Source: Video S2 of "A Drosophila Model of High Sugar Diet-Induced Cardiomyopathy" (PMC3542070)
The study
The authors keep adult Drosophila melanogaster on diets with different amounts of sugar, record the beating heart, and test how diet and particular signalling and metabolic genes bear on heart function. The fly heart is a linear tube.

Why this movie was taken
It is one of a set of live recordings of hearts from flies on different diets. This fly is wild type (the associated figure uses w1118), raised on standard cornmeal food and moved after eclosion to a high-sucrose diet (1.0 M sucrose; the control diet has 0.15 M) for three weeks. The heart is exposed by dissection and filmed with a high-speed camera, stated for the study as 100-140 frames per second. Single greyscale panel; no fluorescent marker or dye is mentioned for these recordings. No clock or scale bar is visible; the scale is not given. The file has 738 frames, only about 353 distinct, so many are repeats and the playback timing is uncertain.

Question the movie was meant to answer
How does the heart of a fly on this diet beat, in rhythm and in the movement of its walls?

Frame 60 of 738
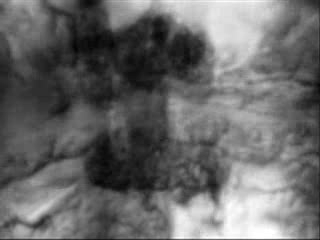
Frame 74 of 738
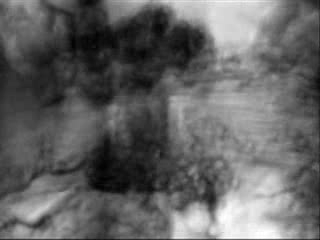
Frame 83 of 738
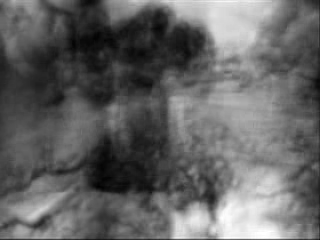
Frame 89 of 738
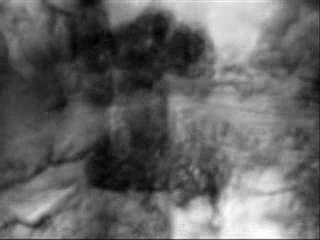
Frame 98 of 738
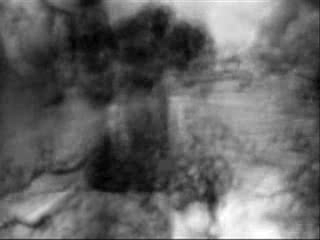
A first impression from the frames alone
Long rests recur at a nearly fixed period of about 42 frames: the heart groups its beats in threes, with slips to four and then two. Seen: peaks read by eye from the kymograph lie near frames 11, 23, 38, 51, 63, 78, 91, 103, 116, 132, 145, 158, 174, 186, 200, 217, 229, 242, 258, 272, 285, 300, 314, 330 and 343. The longer intervals end near 38, 78, 132, 174, 217, 258, 300 and 330, so they recur after 3, 4, 3, 3, 3, 3 and 2 beats. Through the middle of this span they are about 42 frames apart, while the other cycles cluster near 13. The notes began this pattern at about frame 103, but the grouping is already visible earlier, with one four-beat group. Random irregularity would not easily give such ordered grouping. Inference: a slower process may periodically delay the pacemaker. Candidates are a second pacemaker site drifting in phase, Wenckebach-like conduction out of a pacemaker region, or a slow calcium-store or metabolic cycle. A mundane rival is sampling. Only about half of the frames are distinct, and a regular beat sampled coarsely can alias into short-short-long patterns. Simple rounding should give steps of about 2 file frames, and several long-short differences look nearer 3, so rounding alone may not explain it, but uneven frame dropping could.

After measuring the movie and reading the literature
Local movement comes before every long heartbeat rest
In one sugar-fed fly, longer rests between heartbeats return after every two to four beats, and in all 17 of them, but in none of 30 testable shorter rests, a small patch of tissue at the edge of the picture moves before the late beat; what that tissue is, and whether it causes the delay, is unknown.

Missing first: one fly, no second film of this diet, no voltage or calcium signal, and no view beyond the edge where the key movement lies.

The first reader saw long rests returning about every third beat. That holds. Each beat can be dated to about 0.06 file frames. Seventeen of 48 intervals are long, and all 16 gaps between them are two to four beats, which shuffled intervals, a jittered clock and spectrum-matched surrogates rarely or never give. A stricter threshold leaves two gaps of five, and the steady shortening within groups is seen in 9 of 12.

The period of 42 frames is not a separate slow clock. Groups of two, three and four beats last 30, 43 and 57 frames. A single period near 43.5 fits slightly better than chance, as expected when most groups have three beats.

It is not a sampling artefact: a regular beat passed through the same sampling stays regular (SD 0.03 against 1.36). The low-sugar control varies by 3% and shows no such groups.

What marks a long rest? At the upper left edge, tissue shifts about 9.5 frames after a beat and stays shifted until the next beat. Without any template, movement there exceeds all 30 testable short rests in 17 of 17 long ones. The patch was found by searching, but when chosen from the first half alone it separates the second half, 8 of 8 against 16. It begins before short rests end, so it is not a result of waiting longer. A later shift goes with a later beat (r=0.62); its size does not predict the delay.

The cause is untested. I favour a local impulse that fails to spread and postpones the next beat, at 35-40%. Against it: the shift resembles systole little over the patch (r=0.21), is lasting and not a twitch, and no second beat crosses the visible heart. Several other blocks, including one within my right-edge control, also differ, so neighbouring tissue or a different relaxation state remain serious rivals. Constant-rate Wenckebach fits only the early groups.

The paper reports irregular beating and a variability index; none of the figures opened plots beat order. By that index this fly (0.10) is regular. Grouped beating is known from human exit block (PMC12905712); fly papers I opened report ectopic beats, pauses or bursts. What remains new is this ordering and its preceding local movement, in one fly. Calcium imaging of the whole heart would decide it.

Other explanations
1. Neighbouring tissue (gut, alary or body-wall muscle) moves and delays the beat mechanically or by nerve, or shares a driver with it. For: tissue unidentified, poor match to systole, sustained displacement. Against: 17/17 coupling at a narrow phase. About 30%.

2. A different relaxation state already set at the previous beat both lengthens the rest and lets the edge tissue slide passively. For: several other blocks differ between long and short diastoles (six left-side blocks at phase 6-8, count p=0.007; y0 x0 and y160 x60 at phase 7.5-10; y140 x280 and y120 x260 in the wider window); my right-edge control block is not clean (step p=0.052; it includes a block with t=6). Against: the edge patch is identical in both classes at phase 5-6.5 (0.01 and 0.03), and contraction shape is only weakly and not clearly related to the following (r=-0.24) or preceding (r=0.26) interval. About 20%.

3. Textbook Wenckebach at constant pacemaker rate. For: first six groups give group time/(n+1)=10.2-10.7; first-half offset 0.51. Against: it requires offset 1; the whole movie gives 0.25 (0.08-0.46), and error rises from 0.73 to 1.78 frames. About 8%.

4. Independent slow oscillator: duration scales with beat number. About 3%.

5. Video artefact. Regular beats through the same sampling give SD 0.03 against 1.36; harmful jitter raises waveform misfit to 0.19 against 0.049. Two of 49 beats (frames 35, 447) do fit poorly. Edge brightness shows 16-pixel compression blocks (a check picture), so its exact outline is unreliable, but the codec should not separate 17 from 30 at equal phase. About 3%. Even file frames and original timestamps were not available.

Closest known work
Nearest in pattern: PMC12905712 (opened): human sinoatrial Wenckebach with grouped beats, shortening intervals and a pause; here the constant-rate rule fails and the organism is a fly.
Nearest in fly: PMC4087024 (opened passages): ectopic beats and asystoles counted in ageing fly hearts by calcium imaging; ordering of long intervals not reported in what I read.
PMC3542070 (source, opened passages): irregularity and index only.
PMC5459509 (opened passages): hERG/KCNQ mutants with action-potential bursts matching wall movement 1:1; fused bursts, not slightly late full beats.
PMC12965717 (opened passages): high-fat-diet fly arrhythmia through cardiac neurons; mean indices only.
Left as new: in one fly, 2-4 beat grouping with a local movement preceding each late beat.
PMC6403385, PMC4337365: search summary only.

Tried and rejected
Fixed slow period; constant-rate Wenckebach; aliasing, jitter, dropped or duplicated frames. Left-middle-right delay does not depend on interval (|r| up to 0.14). Second beat as whole-frame motion: none. My earlier count of '16 of 17 against 0 of 31' rested on a template mixing both classes, with 14 clear, two weak and one opposite long interval; checks replace it with template-free counts. The first hidden-event script in a check returned empty values. Template timing is unreliable for S3 and S4 (intervals stick near whole numbers); in S1 the lag-1 correlation changes sign with method (+0.40 template, -0.22 centroid).

